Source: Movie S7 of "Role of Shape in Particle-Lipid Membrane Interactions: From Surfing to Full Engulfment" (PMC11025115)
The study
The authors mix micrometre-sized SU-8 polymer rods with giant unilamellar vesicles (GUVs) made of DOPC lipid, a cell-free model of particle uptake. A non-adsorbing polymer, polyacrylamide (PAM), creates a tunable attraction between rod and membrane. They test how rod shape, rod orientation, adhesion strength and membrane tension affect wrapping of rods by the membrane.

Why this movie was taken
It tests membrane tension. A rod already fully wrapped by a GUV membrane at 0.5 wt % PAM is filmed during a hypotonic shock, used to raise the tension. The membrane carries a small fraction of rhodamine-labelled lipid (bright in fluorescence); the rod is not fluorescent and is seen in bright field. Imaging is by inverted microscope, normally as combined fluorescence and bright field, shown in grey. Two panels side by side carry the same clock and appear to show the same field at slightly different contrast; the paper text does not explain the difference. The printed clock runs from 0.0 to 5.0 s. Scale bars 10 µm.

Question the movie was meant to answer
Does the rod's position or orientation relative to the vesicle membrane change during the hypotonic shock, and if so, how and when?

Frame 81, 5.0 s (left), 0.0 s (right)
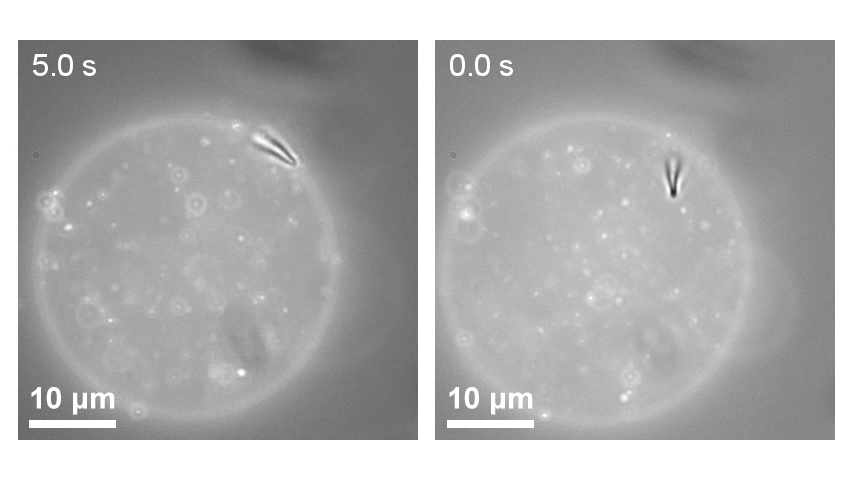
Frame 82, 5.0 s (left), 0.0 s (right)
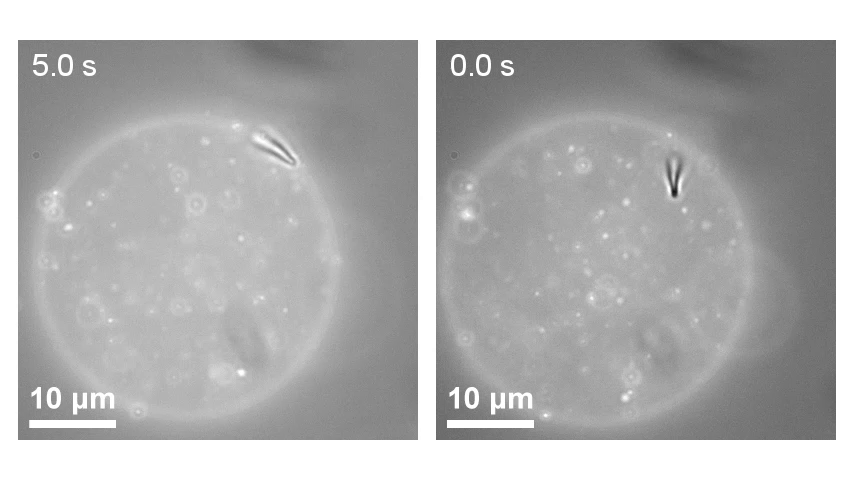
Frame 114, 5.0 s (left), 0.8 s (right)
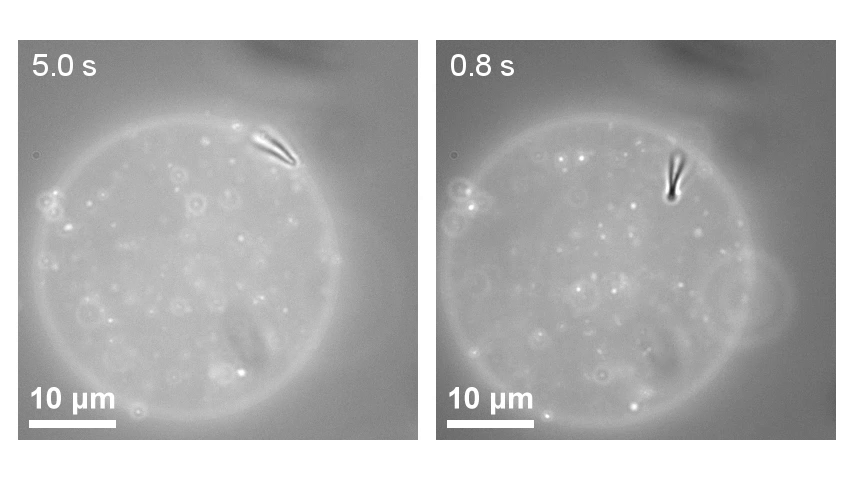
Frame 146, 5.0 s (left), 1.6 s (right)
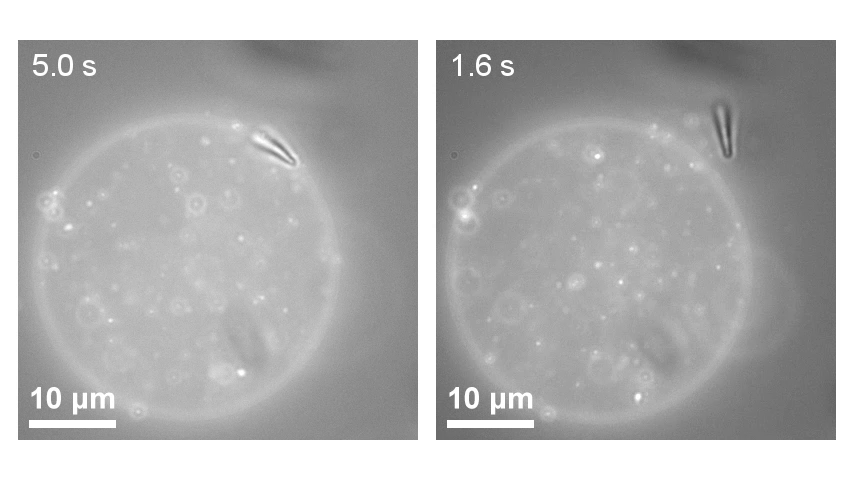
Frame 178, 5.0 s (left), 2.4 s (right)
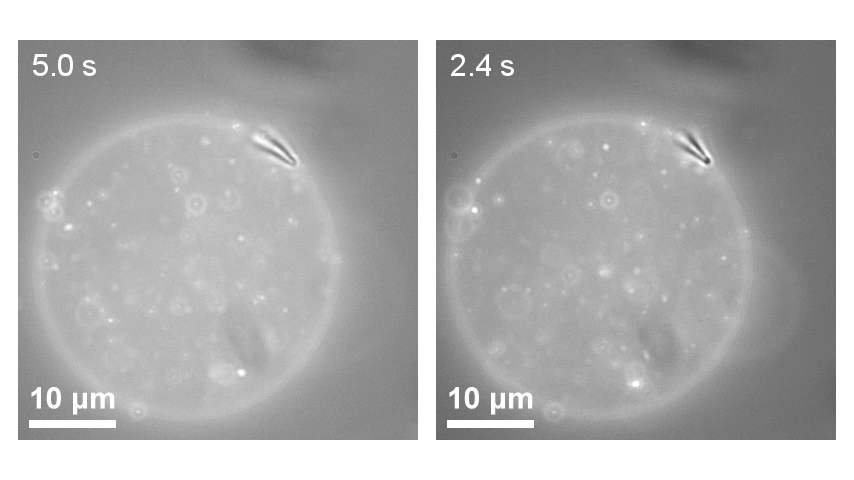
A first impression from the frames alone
The rupture opens at the rod, as if the wrapped particle or its neck were the weak point. Frames: the only visible gap is beside the rod. Inference: a 5 µm radius patch is only about 2% of this GUV's surface, so a randomly placed pore would rarely fall there. The curved neck, the rod end or a sleeve defect could nucleate the pore. Selection matters, because the authors may have chosen this clip since the rod moved. The probable second rod shows no similar event.

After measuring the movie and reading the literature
Swollen vesicle bursts beside its engulfed rod
In one filmed event, a swelling lipid vesicle suddenly shrank while its outline opened where an engulfed rod was thrown out, but whether the rod weakened the membrane there was not tested.

The central tests, pore position over many shocked vesicles and lysis tension with and without a rod, could not be run. What follows rests on 1 event in 1 vesicle.

When a lipid vesicle sits in dilute medium, water enters, the membrane stretches, and eventually a hole opens, vents fluid and reseals. Such swell-burst cycles are known, and internal vesicles have been seen expelled during them. The source paper describes Movie S7 as tension making a wrapped rod unwrap and be 'shot out'.

The first reader noticed a gap beside the rod and asked whether the rod marks a weak point. The opening is visible. In frame 138 the rim is whole; frame 140 is a double exposure; in frame 142 the rod is outside and the outline is interrupted over about 4.5 um, with an inward-bent lip, where the rod had been. SI Fig. S8 shows the same image at 35.15 s, unremarked. Rim contrast there reaches 2.4, below the lowest value in 28 earlier images (4.3). But this is not a clean break: a stricter test finds only 3 degrees below threshold, and the sector stays dim in later images (2.8-4.7 in 146-156) while the rod and debris lie beside it. Contrast alone would not prove a hole or date its closing.

Size does better. The radius is flat for 1.4 s, then steps from 151.8 to 147.7 px within about 0.1 s and stays there. A rod-free mask and an edge criterion agree on a 2.2-2.7% drop, about 7% of the volume. Unwrapping one rod cannot do that. A transient pore is therefore very likely, and it coincides with the ejection to within the frame time.

The cause of its position is untested. A random pore would fall within 5 um of the rod about 2% of the time, but selection spoils that figure: a pore elsewhere might not eject a rod or be shown, and one off the focal equator would not be seen. The area released, 4.4-5.2%, lies within the 2-6% quoted before lysis, so this vesicle gives no sign of bursting early. Because frame 140 contains both states, the movie cannot tell whether the membrane broke and released the rod, or the rod burst out and broke the membrane.

None of the three other movies includes a shock, and radius tracking there was mostly unreliable. Verdict: opening at the rod and sudden deflation confirmed in one event; 'weak point' cannot be told.

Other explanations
1. Unwrapping first, tear second (about 30%): tension opens the neck, the rod shoots out and tears the rim or sleeve. Same site, opposite order. Frame 140 mixes both states in one exposure, so order is unreadable. Against: a freely reversible rod should have unwrapped at tensions near 1e-6 N/m, whereas 4-5% stretch implies mN/m (inference), so a kinetic barrier is needed.
2. Chance pore plus selection (about 24%): only pores beside a rod eject it and get shown. The number of shocked vesicles is not given in the passages read.
3. No bilayer hole (about 8%): mouth of the opening invagination, dent, blur or rod and debris shading. Supported by the absence of a clean break and by dim rim persisting in 146-156. Does not explain the radius step, seen with a rod-free mask; a refocus could add a little (sharpness 11.1 to 10.3).
The second dark body is no control: it is out of focus, its wrapping is not established, and one pore relieves tension everywhere.

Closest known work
Nearest opened: PMC4197780 (passages), Oglecka et al. 2014. GUVs in hypotonic bath show swell-burst cycles with short-lived pores and resealing, and an internal daughter vesicle is expelled during transient pore formation. Same: osmotic pore, abrupt deflation, expulsion of a large object. Left as new: the object is a solid outside rod held in a membrane sleeve, and the outline opens at its attachment site (1 event).
PMC10859933 (passages): hypotonic inflation of GUVs with inward buds; 2-6% stretch before lysis; constriction forces at bud necks suggested, unverified. No solid particle.
PMC9040846 (passages): GUV rupture kinetics, critical tension about 9 mN/m without anionic lipid; no site mapping in what I read.
PMC11365115 (search abstract only): simulated pores prefer the rim of hemifusion diaphragms.
PMC10214445 (search abstract only): dumbbell wrapping by GUVs.
PMC1302742 (Karatekin 2003, a likely closer source on pores and tension) could not be read. No paper found mapping pore sites to wrapped particles; searches covered open titles and abstracts only.

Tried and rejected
First circle fit started from a wrong centre and gave jumping radii; redone. Fixed-circle gap test gave no clean break in 142 and flagged the rod itself in 164-170; local ridge tracing showed the dip in 142 but also low values in 140 and 146-156, so the contrast measure is supporting evidence only. Interior brightness as leakage readout showed no change, and there is no dye inside. Radius control in other movies usable only for S6 right. Lip positions, rod end and 8 um rod displacement are hand readings.

